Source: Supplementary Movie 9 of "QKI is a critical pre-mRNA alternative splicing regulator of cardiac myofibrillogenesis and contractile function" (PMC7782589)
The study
The authors delete QKI in human embryonic stem cells with CRISPR/Cas9, differentiate the cells into cardiomyocytes, and test what QKI does in this process. They also put back single QKI isoforms (QKI-5, QKI-6 or QKI-7) using a doxycycline-inducible system.

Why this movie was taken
It is one of a set comparing sheets with different isoforms put back. It shows a monolayer cardiomyocyte sheet at day 15 of differentiation, from QKI-deleted cells carrying inducible QKI-6, with doxycycline added. The parent line is probably clone H1-8, made from H1 cells, but the movie caption does not say so. The day doxycycline was started is not given for this movie. It is a single greyscale view, apparently transmitted light, with no fluorescent marker visible and black bands above and below. Frame interval, duration and scale are not stated, and no clock or scale bar is visible in the frames supplied.

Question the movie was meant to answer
Does this sheet show spontaneous beating with QKI-6 induced, and what is any movement like in strength and coordination across the field?

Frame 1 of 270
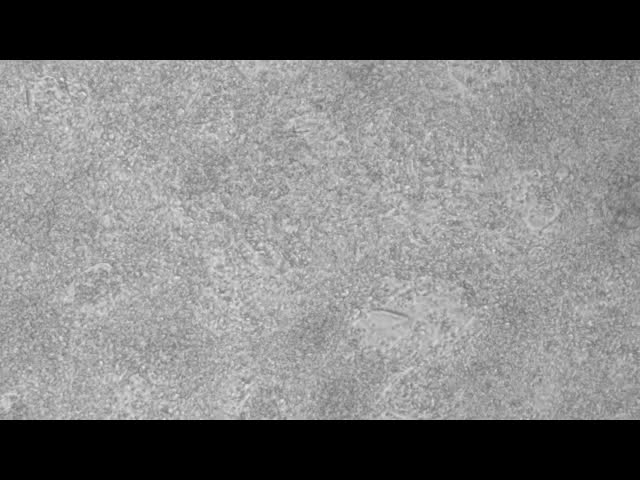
The system is a confluent sheet of human stem-cell-derived cardiomyocytes, whose beat links membrane excitation to force. In such sheets at this stage, cells typically fire spontaneous action potentials, which open calcium channels and trigger calcium release from internal stores. Calcium lets myosin pull on actin within sarcomeres, while gap junctions spread excitation and adherens junctions transmit the pull, so well-coupled cells shorten almost together and then relax.

These cells lack their own QKI, an RNA-binding protein known to guide splicing of muscle transcripts, including those for sarcomere and cytoskeletal proteins [PMC10202634]. Doxycycline supplies QKI-6 alone. The isoforms share an RNA-binding domain but differ at their C-terminal tails: QKI-5 carries a nuclear localization signal, whereas QKI-6 lacks one [PMC8242579] and is largely cytoplasmic [PMC4066780]. With no QKI-5 present, QKI-6 may reach few nuclear transcripts, or affect splicing only indirectly. The test is whether it is enough for a working contractile apparatus.

At the start, the cells form a continuous, densely granular layer, interrupted by smoother patches that may be thinner or contain flatter, possibly non-muscle cells. One patch holds a crease-like line that could reveal tissue strain. Unlabelled contrast resolves neither sarcomeres nor most cell borders, and a single frame cannot say whether the sheet is resting, contracting or quiescent.

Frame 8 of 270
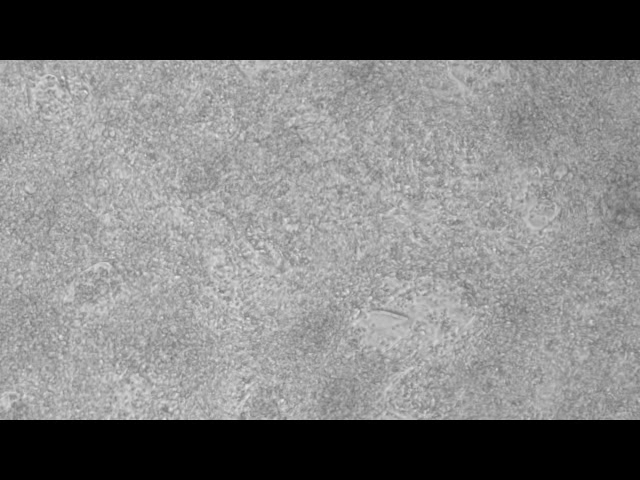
The sheet is beating, and this interval catches the turn from peak pull to partial release. Between about frames 3 and 8 the muscle with fine oblique streaks, midway across the sheet, swings by roughly 0.4% of the field's width, away from the side that holds the curved ridge. Muscle beside the ridge recoils the same way but more slowly. The shift is small, yet neighbouring granules travel together and by different amounts in different regions, so it is tissue deformation and not movement of the stage.

On the ridge side, calcium is probably already returning to internal stores, so thin filaments switch off and the cells let go of their neighbours. The streaked muscle moves much farther than recoil at the ridge alone would carry it. Cells beyond it are therefore probably still shortening and now win the pull. If so, the regions are not contracting at exactly the same moment.

The smooth patch and its crease hardly move, as expected if those cells are passive or firmly anchored. Whether QKI-6 improves this beat cannot be read from this sheet alone.

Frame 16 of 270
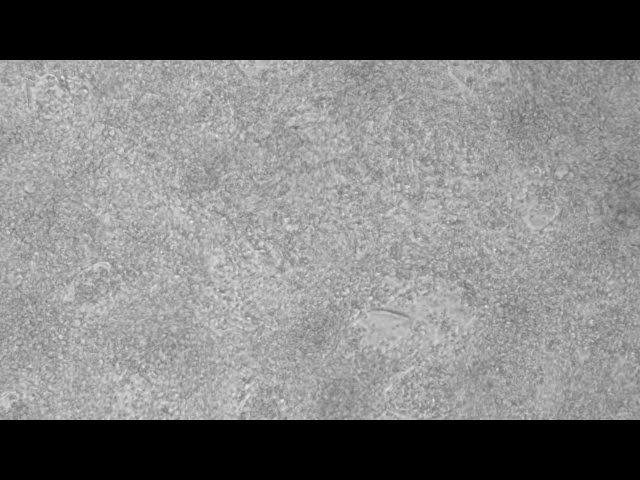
The sheet is in the late part of the same beat: the ridge side has nearly finished recoiling, while other regions are still held away from where they were. From frame 9 to 14 the streaked muscle and the muscle beyond the rounded body keep shifting a little farther from the ridge side and stop near frame 14. By frame 16 the streaked muscle has started back. The muscle beside the ridge moves only slightly over these frames.

A pause of this kind means that shortening and stretched regions nearly balance, so the tissue carries tension with little travel. In healthy stem-cell-derived monolayers on rigid surfaces, unequal cells are also known to shorten and stretch one another in several phases within one contraction [PMC9299844], so this alone need not mean faulty excitation. Calcium would probably be falling at different rates in different regions, through SERCA and sodium-calcium exchange.

The granules sharpen suddenly at frame 13 without any tissue movement, so that change is a refresh of the video and not a phase of the beat. The creased patch stays almost in place.

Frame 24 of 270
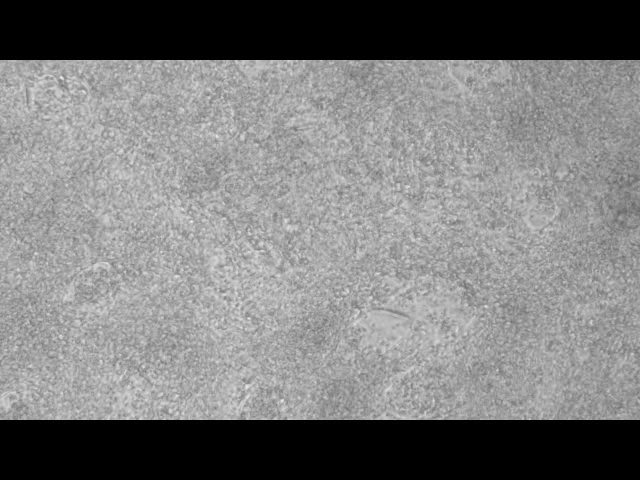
The sheet relaxes and comes to rest. Between frames 17 and about 22 the streaked muscle and the muscle beyond the rounded body glide back toward the ridge side, the streaked muscle by roughly 0.2% of the field's width. By frame 24 movement has almost ceased everywhere, which marks the resting phase between beats.

This return is gradual, unlike the quick swing near frame 4. The last regions to let go are probably those whose calcium falls latest, and elastic recoil of stretched neighbours and of cell-substrate attachments would finish the movement. Because all parts settle together without lasting distortion, the cells are still firmly joined to one another and to the surface beneath.

The curved ridge is already still, and the creased patch moves only slightly as it settles. The ridge region therefore completes its cycle before the streaked muscle does, so relaxation is staggered across the sheet. The force is weak, but it is enough to move whole neighbourhoods of cells and then release them.

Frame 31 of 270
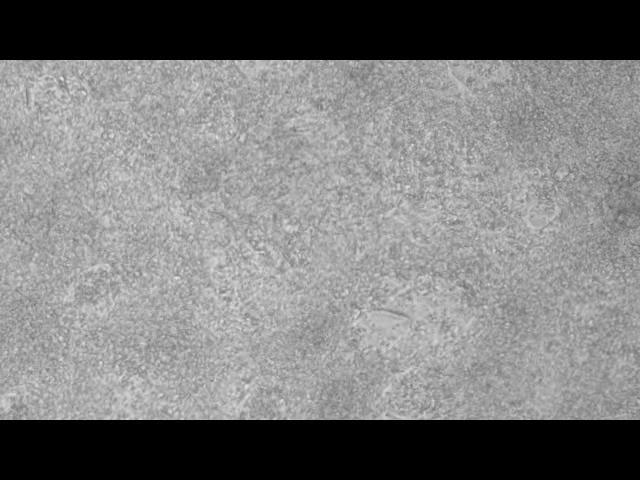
The sheet starts a new beat, and it starts on one side. All regions are still until frame 28. At frame 29 the muscle around and beyond the curved ridge is pulled abruptly toward the near margin of the field, by up to about 0.35% of the field's width within two frames. By frame 31 the pull has reached the streaked muscle, while muscle on the far side beyond the rounded body has barely moved.

This order is what a travelling wave of excitation would produce. Cells nearer the source, which probably lies outside the view, depolarize first, and current through gap junctions brings the next cells to threshold. Each region first gets pulled toward tissue that is already shortening, before its own myosin takes up the load. Mechanical pull alone could carry some of the movement forward, and without a voltage or calcium marker the two cannot be separated.

Granules soften as the tissue moves, so the softening accompanies contraction, though compression exaggerates it. The onset is fast but the displacement small, so excitation appears to work here while force, or the freedom to shorten, is limited.

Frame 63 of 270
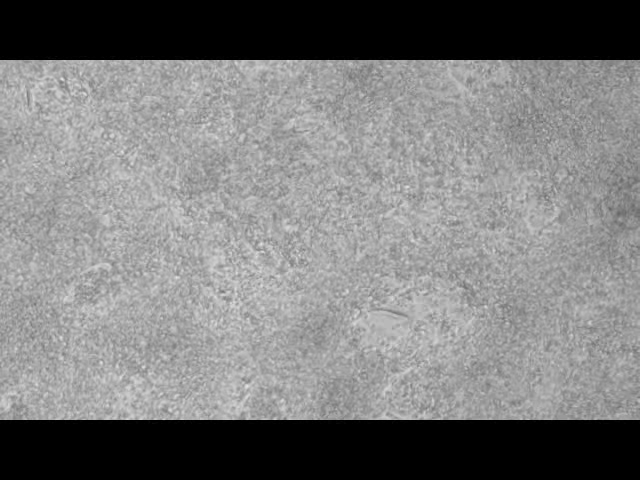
The sheet completes one full beat and begins the next, so spontaneous rhythmic beating is now visible. The pull peaks near frame 33, when the streaked muscle has been drawn toward the ridge side by about 0.3% of the field's width. By frame 37 it has reversed, and it stays displaced the other way until about frame 45 before returning. The sheet rests from about frame 49 to 57. Muscle on the ridge side moves again at frame 59, and the pull peaks at frame 63, 30 frames after the last.

The reversal shows regions competing: early cells stretch those ahead of them, then late cells shorten and pull back while the early ones relax. Much of the work is thus spent deforming neighbours instead of shortening the sheet as a unit.

The ridge shifts by about 0.1% of the field's width and the creased patch by less, with the patch displaced later and for longer than the ridge. The patch therefore behaves as something pulled by its surroundings. Everything returns to its starting position, so the contraction is elastic and reversible. With QKI-6 induced, the sheet beats regularly but weakly.

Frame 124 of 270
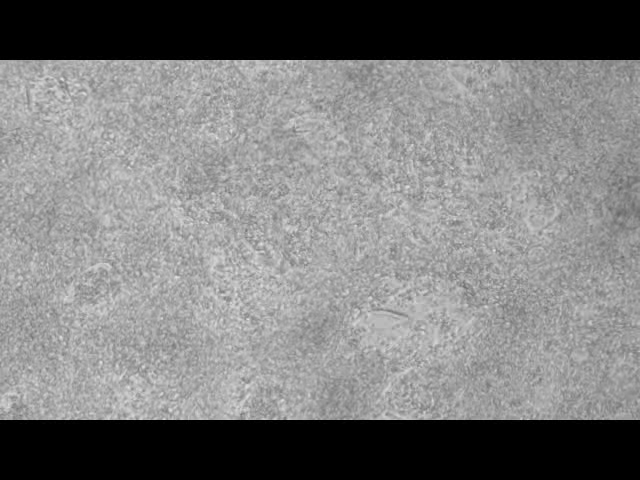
The sheet repeats the beat twice more with the same timing and path. New contractions start on the ridge side at about frames 88 and 119 and peak near frames 93 and 124, so the cycle stays close to 30 frames. In both, muscle on the far side beyond the rounded body follows five or six frames after the ridge side, about one sixth of the cycle.

Such constancy points to a single dominant source driving this field, with gap junctions carrying excitation in the same direction each time. Independent cell clusters firing at their own rates would drift out of step. The video refreshes every 12 frames, which cannot produce a 30-frame cycle or an ordered front.

Movement fills about two thirds of each cycle and rest only about one third, so this is a slow contraction and release more than a brief twitch. Peak displacement, averaged over the sheet, is under 0.2% of the field's width and nearly identical from beat to beat. Beat-to-beat calcium release is therefore probably steady, and the small movement probably reflects limited force or opposing pulls, not failing excitation.

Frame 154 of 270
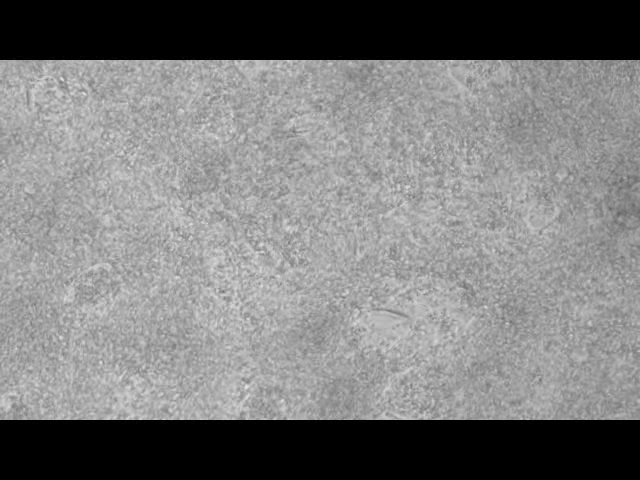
The sheet finishes one beat, rests, and fires another, and its regions relax at clearly different speeds. After the pull at frame 124, muscle beside the ridge loses most of its displacement within about ten frames. Muscle on the outer side of the dark patch stays displaced until about frame 135 and settles only near frame 145. The sheet is still from about 145 to 148, contraction starts again on the ridge side at 149, and the pull peaks near frame 154.

While contraction lasts, some neighbourhoods shrink by up to about 3% in area while others stretch by about 1.5%. Stronger or later-relaxing cells are probably stretching weaker ones. In stem-cell-derived monolayers on rigid surfaces, unequal cells give just such multiphasic movement even when their action potentials match [PMC9299844], so the staggered relaxation need not come from staggered excitation.

The streaked muscle swings toward the ridge side, reverses and returns as before. Its streaks are persistent tissue features carried by the beat. The whole field takes part in the rhythm, but its parts neither peak nor relax together.

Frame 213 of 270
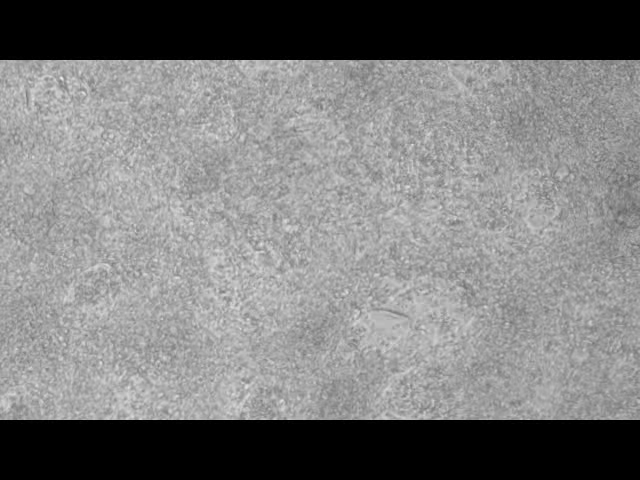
The sheet keeps its rhythm, with one complete further beat and another under way at frame 213. After relaxing by about frame 173 it contracts from the ridge side at frame 180, peaks near 185, and rests again from about 203 to 208. The next contraction starts at about frame 209. At frame 213 it has pulled the ridge-side muscle fully, the middle of the sheet is moving, and the farthest corner beyond the rounded body has yet to follow.

The path is the same as in earlier beats, so the front is still conducted in one direction from the same side. Peak movement matches earlier beats within a few percent, which gives no sign of fatigue, arrhythmia or calcium overload over this stretch.

The oblique streaks persist throughout because they are standing folds or aligned borders, yet they shift back and forth with every beat. The ridge shifts only slightly and the creased patch least of all, so attachment or missing muscle limits travel there. Working excitation with little net shortening would fit poorly built or weakly anchored sarcomeres, although no marker here shows them.

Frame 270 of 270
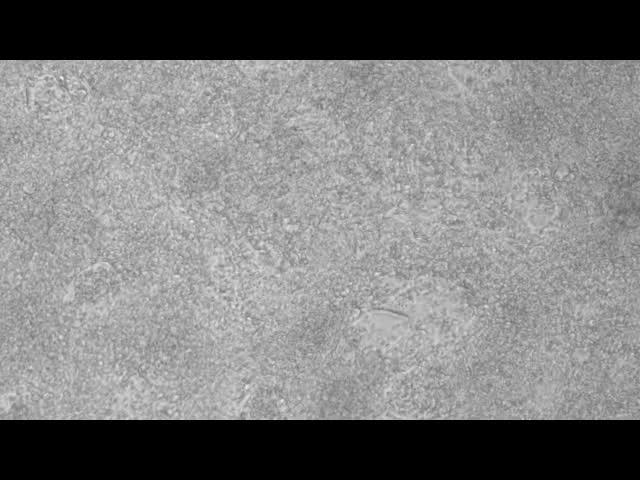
The sheet ends the movie still beating. The pull under way at the last note peaks near frame 215, the tissue relaxes by about frame 234, and another contraction runs from frame 241 to a peak near 246. The sheet rests again by about 265, and the ridge-side muscle has begun the next pull at frames 269 to 270. Across the movie, eight contractions start and peak at intervals of 29 to 32 frames, besides the beat already in progress at frame 1.

Excitation and calcium release are therefore recurring reliably, and cell-cell coupling is good enough to carry each beat across the field in one direction. The limitation lies more plausibly downstream, in how much force the cells make and how evenly they share it. Mis-spliced sarcomere transcripts would be a plausible cause, since largely cytoplasmic QKI-6 may replace little of QKI's nuclear work.

With QKI-6 induced, beating is present and regular, weak in displacement, and ordered in time without being simultaneous. One field cannot show that QKI-6 lacks function, since its expression level and induction timing are unknown here.

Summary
The sheet beats spontaneously, weakly and regularly throughout. Cardiomyocytes beat when excitation raises calcium and myosin shortens sarcomeres; junctions spread excitation and force. The movie opens during a beat, then shows eight more, peaking near frames 33, 63, 93, 124, 154, 185, 215 and 246, with another starting at the end. The steady 30-frame cycle is not the video's 12-frame refresh, and neighbouring regions move by different amounts in a fixed order, so neither compression nor stage movement explains it.

Each contraction starts in the muscle beside the curved ridge and reaches the far side five to seven frames later. Tissue midway, with the oblique streaks, is first drawn toward the ridge side, then pulled back the other way as later regions take over, and finally returns. The sheet then rests for roughly a third of the cycle or less. It stays attached and whole, with no lasting shortening from frame 1 to 270.

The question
The movie answers most of it. Spontaneous beating with QKI-6 induced is present. Movement is weak: averaged over the sheet it peaks below 0.2% of the field's width, and the creased patch moves least. Rhythm is regular, but the real rate is unknown because the frame interval is not stated. Coordination is partial: the whole field follows one rhythm, but as a travelling wave with staggered relaxation, some areas stretching while others shorten. This is compatible with the paper's caption, which calls the sheet weak and asynchronized, if that means not simultaneous; separate, unrelated rhythms are not seen here.

Measured the same way in one movie each, displacement is about a third of that with QKI-5 induced or in the parent H1 sheet, and similar to the QKI-deleted H1-8 sheet. It is about twice that in the uninduced QKI-5 line or the QKI-7 sheet. QKI-6 therefore shows no clear rescue of strength, although magnification and speed may differ between movies and single sheets cannot prove this.

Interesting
First, rhythm is better preserved than force. Regular conducted beats with tiny displacement suggest working pacemaking and coupling but poorly assembled sarcomeres. In QKI-deleted cardiomyocytes, alpha-actinin is mis-spliced and lost and myofibrils are disorganized [PMC8242579]. Confidence is moderate, since an almost isometric sheet would look similar. Calcium imaging with traction force microscopy and alpha-actinin staining, with and without doxycycline, would separate these.

Second, the movement has two phases, a quick pull and then an opposite, longer displacement, as early and late regions compete. This could come from conduction delay or from unequal cells on a rigid surface, which gives multiphasic contraction even in normal stem-cell-derived cardiomyocytes [PMC9299844]. Confidence is moderate. Voltage mapping with motion tracking, repeated on a soft gel, would show which dominates.

Third, the smooth, creased patch is the least mobile region and may contain thin or non-muscle cells that anchor the sheet and damp its movement. Confidence is low, as the cells are unlabelled. Staining for cardiac troponin T, vimentin and connexin 43, with displacement mapped around the patch, would show whether it is non-muscle and mechanically passive.

